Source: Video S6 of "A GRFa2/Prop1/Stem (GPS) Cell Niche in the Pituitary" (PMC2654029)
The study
The authors examine cells in the rodent and human pituitary that carry GFRa2, a co-receptor of the Ret receptor for the ligand Neurturin. They map where these cells lie, what else they express, and how they behave when isolated and cultured.

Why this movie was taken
It is one of several recordings of the purified GFRa2-positive fraction in culture. Pituitaries, most likely rat (the paper says some experiments were repeated with mouse cells), were dispersed with collagenase, sorted with an anti-GFRa2 antibody, and kept in suspension in uncoated wells in serum-free conditioned medium (SpherM). Cultures were video-recorded after about 5 to 7 days. It is a single transmitted-light view with no fluorescent marker. The yellow square and the toolbar in the first frame appear to belong to the capture software. Framing and magnification differ between the first and last frames; whether both show the same object is not stated. Frame interval, duration and scale are not given.

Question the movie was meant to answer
What do the purified cells look like after some days in suspension, and what, if anything, changes or moves during the recording?

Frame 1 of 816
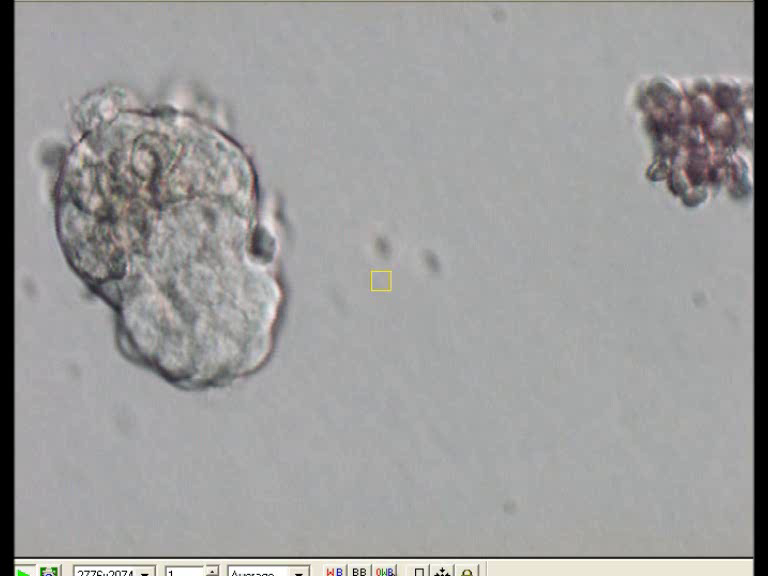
The adult pituitary's hormone-secreting cells sit alongside less specialised populations, and from other work the cells lining the gland's cleft are a suspected progenitor source. GFRa2 is a membrane-anchored co-receptor: it binds Neurturin and presents it to Ret, a tyrosine kinase linked to survival and differentiation. In uncoated wells without serum, cells cannot readily spread on the plastic, so those that persist must hold on to each other. The recording asks what sorted cells build under these conditions, and whether it is active.

Here the cells form a compact, two-lobed body rather than a loose heap. A smooth, continuous outer border suggests tight cell–cell adhesion, probably an epithelial-like surface layer, and individual cells are hard to tell apart. One lobe is heterogeneous, with curved internal boundaries that could be folds, vacuoles or small cavities; the other is paler and evenly granular. They may be two fused aggregates or regions of one structure. Small rounded cells or remnants cling outside, perhaps shed or dying. The separate clump keeps distinct, round, strongly absorbing units, possibly red blood cells carried through dispersal. A single frame cannot separate clonal growth from aggregation, nor show motion; without a marker, cell identity also stays open.

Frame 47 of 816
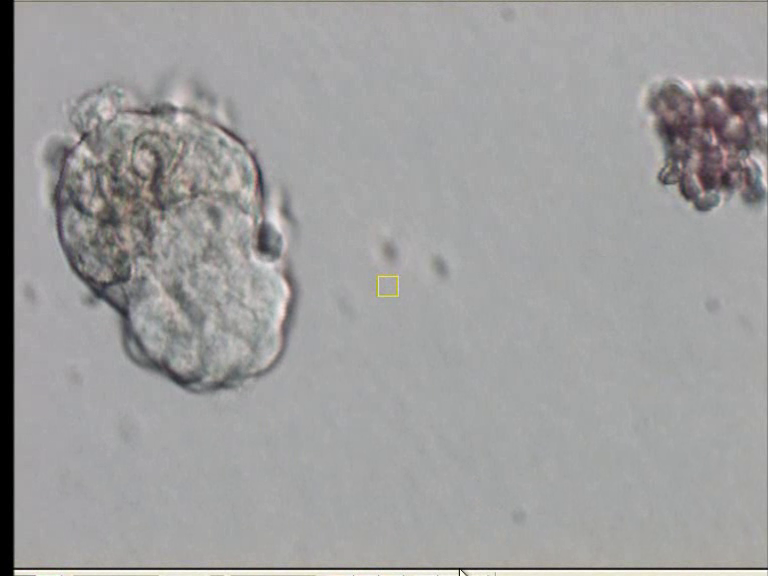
The cell body keeps its architecture but is already turning as one piece, by about 2 degrees, with no clear growth, contraction or cell loss. The notch cell and paler lobe swing slightly toward the notch side, while the separate clump does not turn, so the motion belongs to the body. Most of it comes near the end of the stretch. The enlargement of about 2% is shared by the clump and the loose particles, so it is a screen zoom rather than swelling. The lobe boundary and the curved folds or cavities of the heterogeneous lobe keep their arrangement, and the small dark cell stays lodged at the notch.

This cohesion fits cells already bound by mature adhesions, more than a loose heap still compacting, though the unknown time base means slow remodelling or division could be missed. The particles keep their places relative to one another, so no broad current is visible. A weak force at the body's own surface, such as beating cilia, could turn it, but settling or a local drift would look the same over so small an angle.

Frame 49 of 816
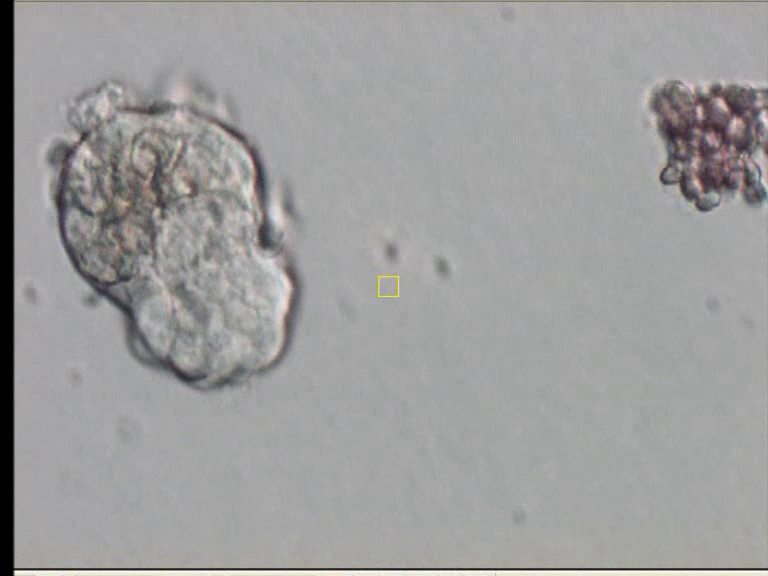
The cell body makes a small turn, a little over 1 degree in the same direction as before, while keeping its two-lobed architecture, so no division or breakdown of adhesion is visible. The curled fold or cavity and the boundary between the lobes are carried along together. At the notch, the rounded dark cell bulges less and looks partly hidden beside the rim, and some contours in the paler lobe are clearer, perhaps borders between closely packed cells.

The turn and these new details arrive together and abruptly. The neighbouring clump sharpens too, so a change of focal plane explains the altered detail, but the clump does not turn with the body, so focus does not explain the rotation. A slight tilt of the body remains possible. Contractility would be supported only if the margin moved in and recovered repeatedly while the clump stayed still. The notch cell's altered profile does not show that it has detached, died or been absorbed.

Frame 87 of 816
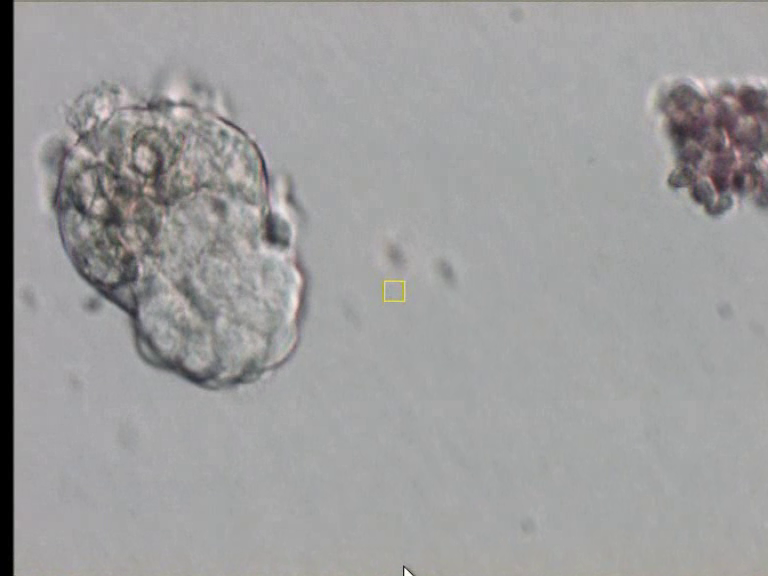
The cell body goes on turning slowly in the same direction, by about 3 degrees in small steps, and keeps its shape and cohesion. The separate clump does not turn, although it softens as a gradual focus change reveals another level of the body's thickness. The cell at the notch regains a rounded, dense profile, so its earlier flattening did not mean detachment or absorption. The margin shows no repeated inward pull and recovery, which weakens the idea that the surface layer was contracting, while a lasting weak torque fits better.

At this level, the heterogeneous lobe's curled contour resolves into a ring with a clear centre, with other rounded profiles beside it. These are probably vacuoles or small fluid-filled cavities, although cells packed deep in the lobe could look similar. In the paler lobe, the far end has a scalloped border that suggests closely packed cells bulging slightly outward. The lobes therefore appear to differ in internal organisation, but whether that reflects lumen formation, degeneration or different cell types remains open.

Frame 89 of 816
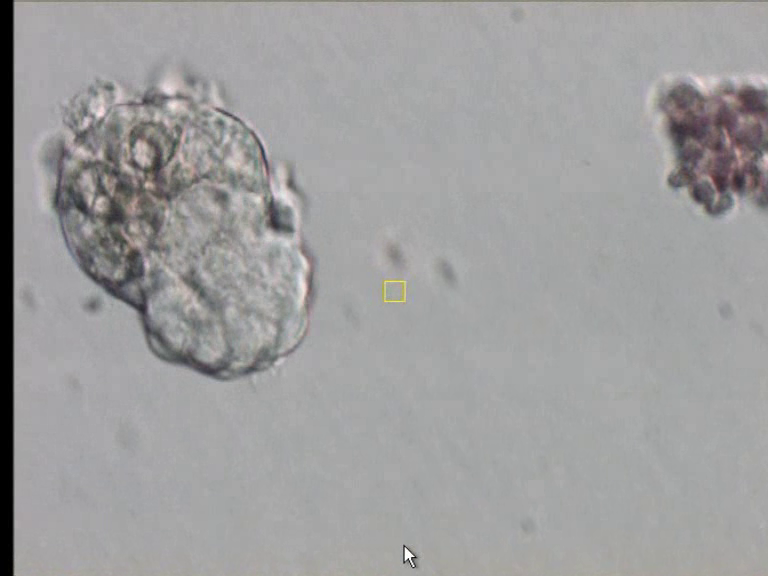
The cell body turns by a further 3 to 4 degrees in one abrupt step, more than in the whole previous stretch and in the same direction. The paler lobe and the notch cell swing together around the flank of the heterogeneous lobe, which hardly moves. The ring-like profile and the lobe boundary are carried along, so adhesion holds the cells as one mechanical piece. The outline does not shrink, which argues against contraction as the cause.

A flow through the medium or a knock to the dish seems less likely, because the nearby particles and the separate clump stay put, although they could be stuck to the plastic. Beating cilia on surface cells could supply such a torque, probably with that flank acting as a loose pivot. Fine, short projections at the paler lobe's far edge look like a ciliary fringe, which supports this idea without establishing it. Because the step follows a slow drift the same way, a single settling event is less likely, but an uneven recording interval could have squeezed a longer slow turn into one step.

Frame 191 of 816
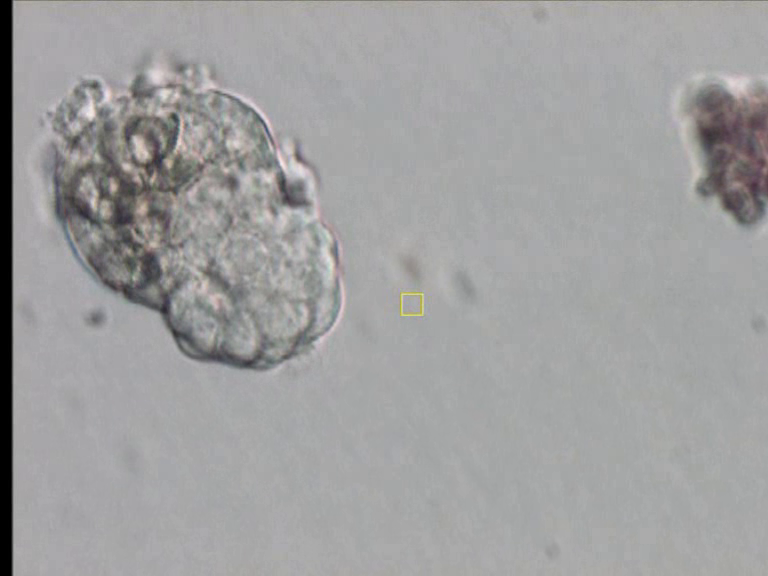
The cell body keeps turning about the outer flank of its heterogeneous lobe, by roughly another 8 to 9 degrees. The notch cell and paler lobe travel farthest, while that flank barely moves, so it probably rests on or sticks to the well and serves as a pivot. The ring, the lobe boundary and the scalloped end keep their arrangement, as expected if adhesion transmits the force through the whole body. Its apparent enlargement is zoom, not growth.

The turning favours a sustained torque. The pace is uneven: a slow drift, then about 5 degrees through a run of small steps midway, then very little. No single jump carries it, so missed time is a weak explanation, although many images in the recording are repeats and exact pauses cannot be read. Nearby particles do not turn with the body. A fringe of fine, short filaments stands off one stretch of the paler lobe's far end and persists, as a tuft of cilia would. Beating surface cilia remain the best candidate, but no beat is resolved and a gentle current acting on a loosely tethered body is not excluded.

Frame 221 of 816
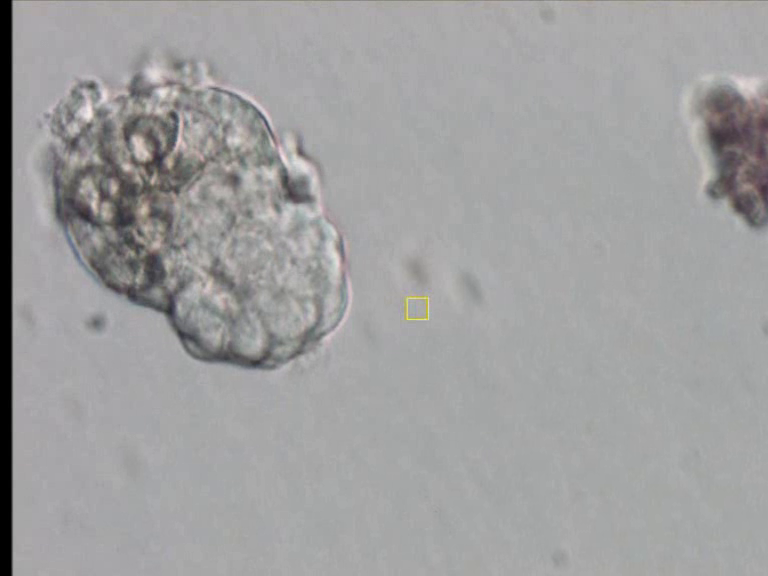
The cell body probably keeps turning, but very slowly, by only about 1 to 2 degrees. Once the shared zoom is discounted, the paler lobe's far end and the notch cell swing slightly toward the notch side, while the heterogeneous lobe's outer flank stays nearly fixed. The separate clump and nearby particles show only the zoom, so the turn belongs to the body. It accumulates in small increments with no sudden step, which suits a weak, lasting torque better than another knock, although a gentle drift on a loose tether would look similar.

The ring, the lobe boundary and the scalloped cells keep their arrangement, so the cells do not appear to be exchanging neighbours or crawling past one another. Something acting at the outer surface therefore remains more likely than internal rearrangement. Cilia are still only a guess: the faint fringe persists at the paler lobe's far end, but its motion is not resolved.

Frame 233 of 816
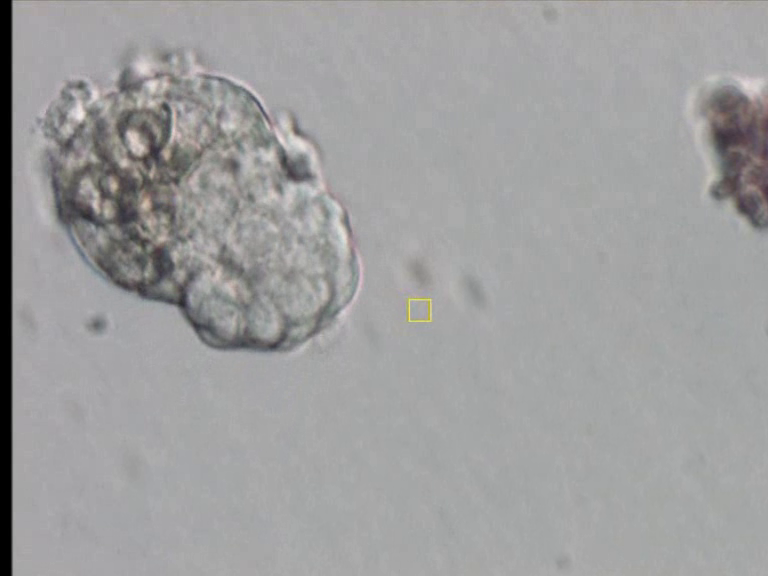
The cell body is now turning faster as one piece, by about 6 degrees over far fewer frames than its previous 1 to 2. The direction is unchanged: the scalloped end swings outward and toward the notch side, the notch cell moves ahead of it, and the outer flank of the heterogeneous lobe remains almost still. The ring and lobe boundary rotate through a similar angle, and the remnants attached to the surface appear to go with them, so the adhesions pass the load through both lobes without visible neighbour exchange.

The turn comes as one step of nearly 2 degrees, a brief repeated image, and then three more steps of similar or smaller size, with no abrupt focus change. Each new image therefore carries a larger angle than in the slow drift before, which suggests a stronger net torque or less drag, unless the recording interval changed. The neighbouring clump and loose particles barely shift. This favours a torque generated at the body's own surface, probably by beating cilia, with the pace perhaps set by drag at the tethered flank. A beat is still not resolved, and a local current remains possible.

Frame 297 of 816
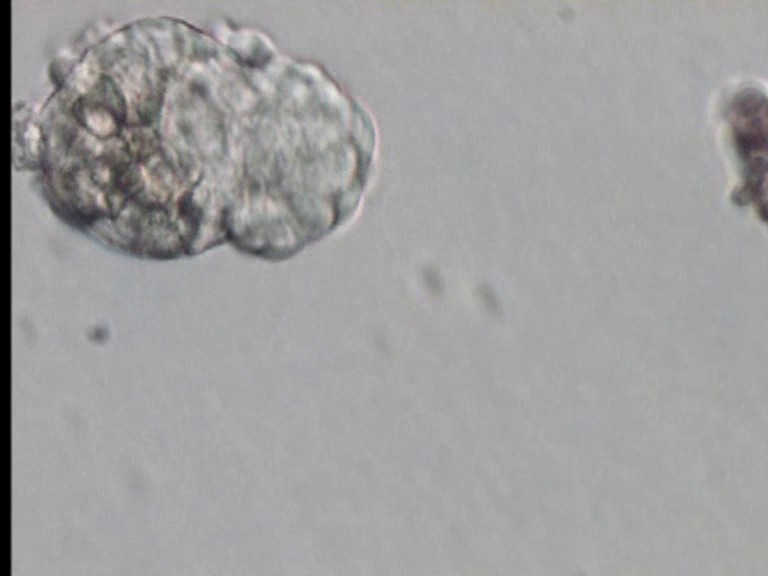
The cell body's turning has become a sustained swing of about 32 degrees in the same direction. It starts with a short move of about 4 degrees and a near rest, then rises to about 2.6 degrees per new image and holds close to that pace. The paler lobe and notch cell sweep widest, while remnants beyond the pivot move the opposite way, so the heterogeneous lobe still turns about a point near its outer flank. Because motion at this scale carries almost no momentum, the rise to a steady pace means more driving force or less drag. Probably the tether at that flank is loosening under a steady ciliary torque, although uneven recording time could mimic this, and the first still stretch is a repeated image.

The adhesions hold, with both lobes and the attached remnants moving together. The ring's crescent and the scalloped cells look different while nearby particles keep similar sharpness, so the body is probably also tilting, showing other cells. Streaks in the paler lobe run along its travel and are probably motion blur, not cilia. The still particles and near-stationary clump argue against broad flow, but a local current is not excluded.

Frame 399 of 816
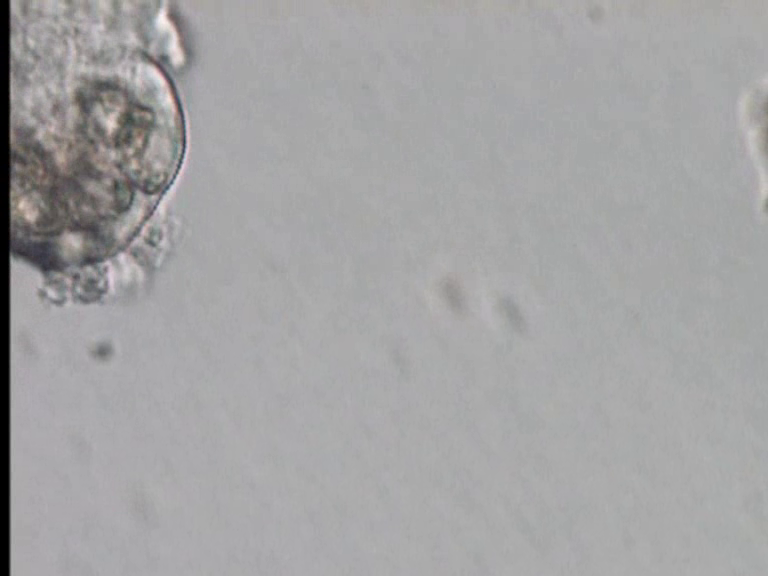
The cell body is now rotating through most of a quarter turn in the same direction, and it is also travelling. The paler lobe swings out of view, while the remnants that sat on the heterogeneous lobe's outer flank sweep round to the side facing the single dark particle. That flank was not a lasting anchor, as I suggested earlier: it has moved along with the body, so any tether has released or slid. Turning is fastest early and slows towards the end, which could reflect renewed drag or uneven recording time.

The nearby particles stay put apart from zoom, so a surface-generated torque, probably from beating cilia, remains the best guess, but no beat is resolved.

The heterogeneous lobe shows several rounded compartments beneath a smooth, clear rim, and their outlines change as it turns. Tilting and focus probably account for this; they may be cavities or large vacuoles enclosed by an epithelial-like layer, with attached remnants still held outside.

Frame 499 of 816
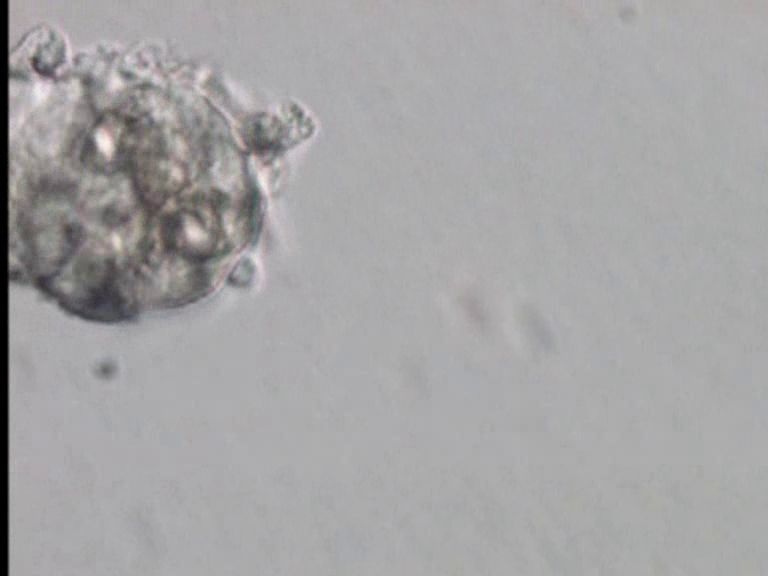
The cell body goes on turning, by roughly another quarter turn in apparently the same direction, so its earlier slowing was not a stop. The attached remnants sweep from the side facing the single dark particle to the flank facing open medium and beyond. A small rounded cell follows them along the rim, so adhesion holds even these outlying cells. Turning is fastest in the first half and falls to less than half that rate by the end, so either the net torque weakens or drag rises, if the recording interval is even. The body also seems to advance into the open medium, though its changing profile contributes to this.

The loose particles show only the zoom, and even the dark one beside the passing body is not swept along. It may be stuck to the plastic, but a broad flow looks less likely than propulsion from the body's own surface, probably by cilia; no beat is resolved.

The smooth clear rim gives way to rougher, granular surface, and rounded compartments fade as others with bright centres appear. The body is probably rolling in depth, bringing different cells and cavities into focus rather than rearranging them.

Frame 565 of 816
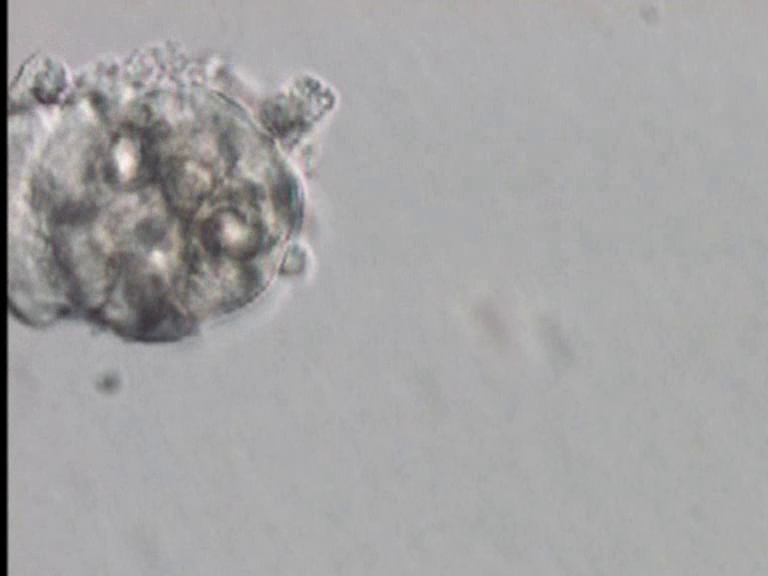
The cell body keeps turning in the same direction but much more slowly, by about 10 to 11 degrees compared with the earlier quarter turn, while advancing into the open medium. It moves in steps of about half a degree per new image, somewhat smaller toward the middle, and then continues across a brief loss of focus. The moments when it seems to halt are repeated images, so they do not show that the drive stopped. Reduced drive or renewed drag against the well could explain the slowing.

The remnants and the small rim cell swing with the body while nearby particles show only the zoom, so surface propulsion, probably ciliary, remains likelier than a broad flow; no beat is resolved. A pale, smooth-edged region comes into view behind the lobe, probably the paler lobe, still joined.

The bright-centred compartments now keep their relative positions, so the turn is mostly in plane, with less rolling than before. They also reappear unchanged after the defocus, which suggests stable internal structures, probably fluid-filled cavities or vacuoles, rather than passing focus effects.

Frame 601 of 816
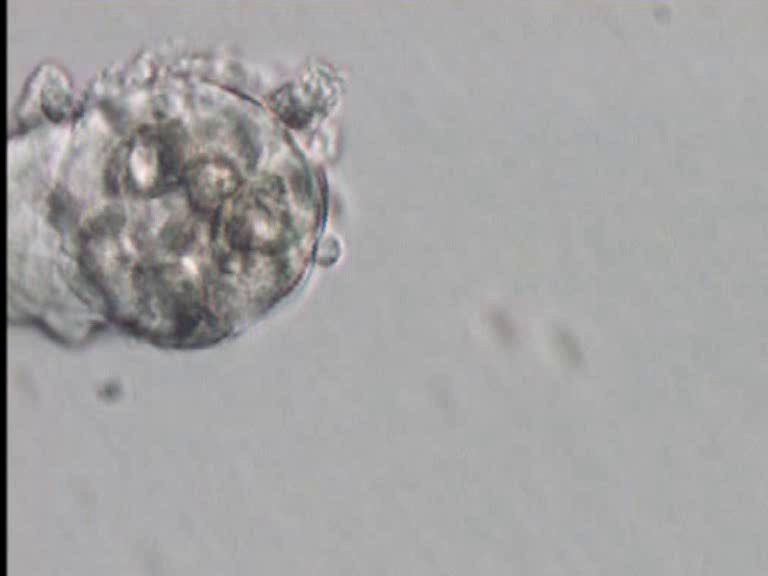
The cell body keeps propelling itself as one piece, turning about 6 degrees more in the same direction while creeping into the open medium. The pace resembles the average of the last stretch, but the steps are even and without a pause, suggesting a weak, steady net drive balanced by drag. The small rim cell and remnants move with it, while the particles show only the slight zoom. Ciliary beating at the surface remains the best guess, still unresolved.

The pale region behind the lobe emerges further, with a bulging margin and a clear boundary against the compartmented lobe. This strengthens its identity as the paler lobe, so the two-lobed structure has probably survived the rotation. The rounded cell at their junction may be the earlier notch cell, but it was not followed throughout.

The compartments keep their arrangement. The largest now shows a double-curved edge and finer interior detail as focus or tilt changes, so it could be a packed group of cells rather than an empty cavity.

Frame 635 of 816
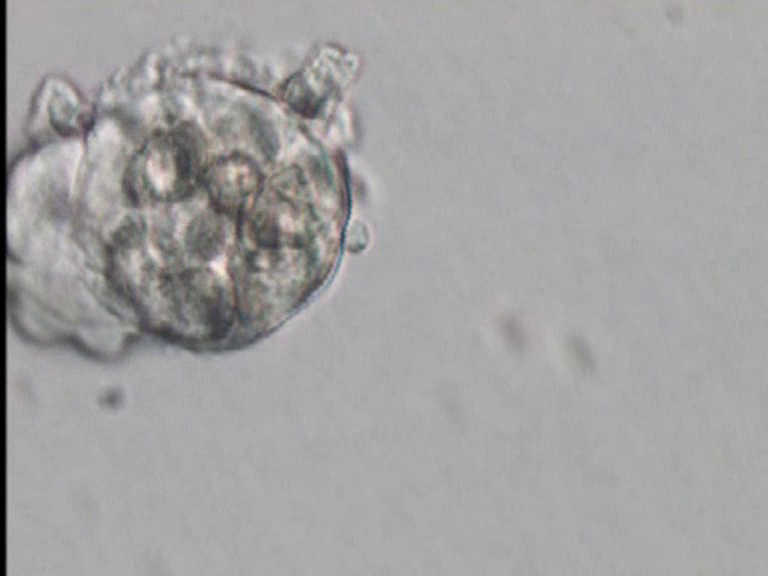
The cell body keeps its weak, steady drive, turning about another 6 degrees in the same direction and moving a little further into the open medium. Its pace almost matches the last stretch, with small steps and no pause, so the net torque and drag have probably settled into balance. The rounded cell at the lobe junction, the remnants and the small rim cell move through similar angles, whereas nearby particles show only the slight zoom. That again favours propulsion at the surface, probably by cilia, although no beat is resolved.

More of the pale lobe swings into view, with a bulging edge like the earlier scalloped one and a distinct seam against the compartmented lobe, which further supports its identity.

Near the end, the compartments gain finer texture and the brightest one dims at its centre, while neighbours keep their places. A small tilt or focus shift explains this better than cell rearrangement. The bright centre is therefore partly optical, and whether it marks a true lumen remains open.

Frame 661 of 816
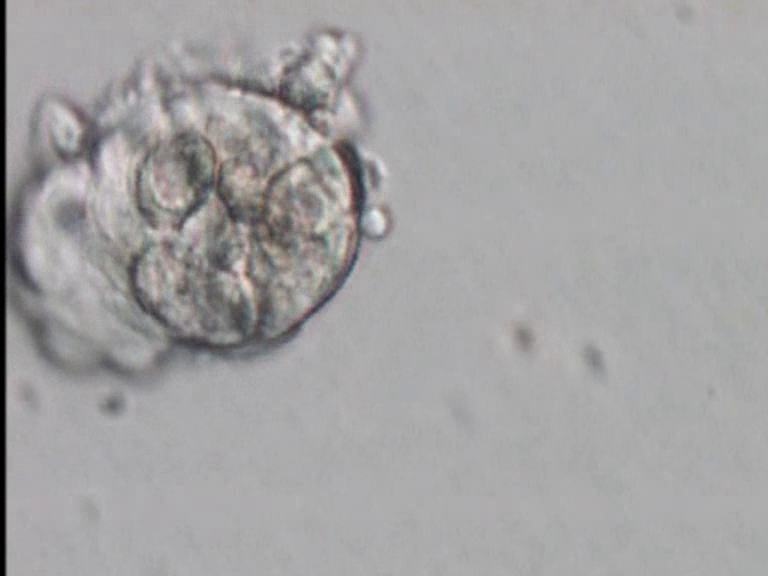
The cell body still propels itself as one piece, turning about another 6 to 7 degrees in the same direction and edging slightly into open medium. It moves steadily at first, with a somewhat larger last step that coincides with a focus change, so that step may not mean stronger drive. The junction cell and rim cell swing together through similar angles while the loose particles show only zoom, so adhesion and a weak surface torque, probably ciliary, still explain the motion. Spiky projections now show along one flank, but they could be debris, and no beat is resolved.

The sharper plane shows the compartments with thin, smooth boundaries and granular interiors, and one contains a smaller rounded profile. My earlier reading of them as fluid-filled cavities now looks less secure: large cells or tight cell groups fit at least as well, though vacuoles with contents remain possible. The compartments keep their neighbours, so this is newly revealed structure rather than rearrangement.

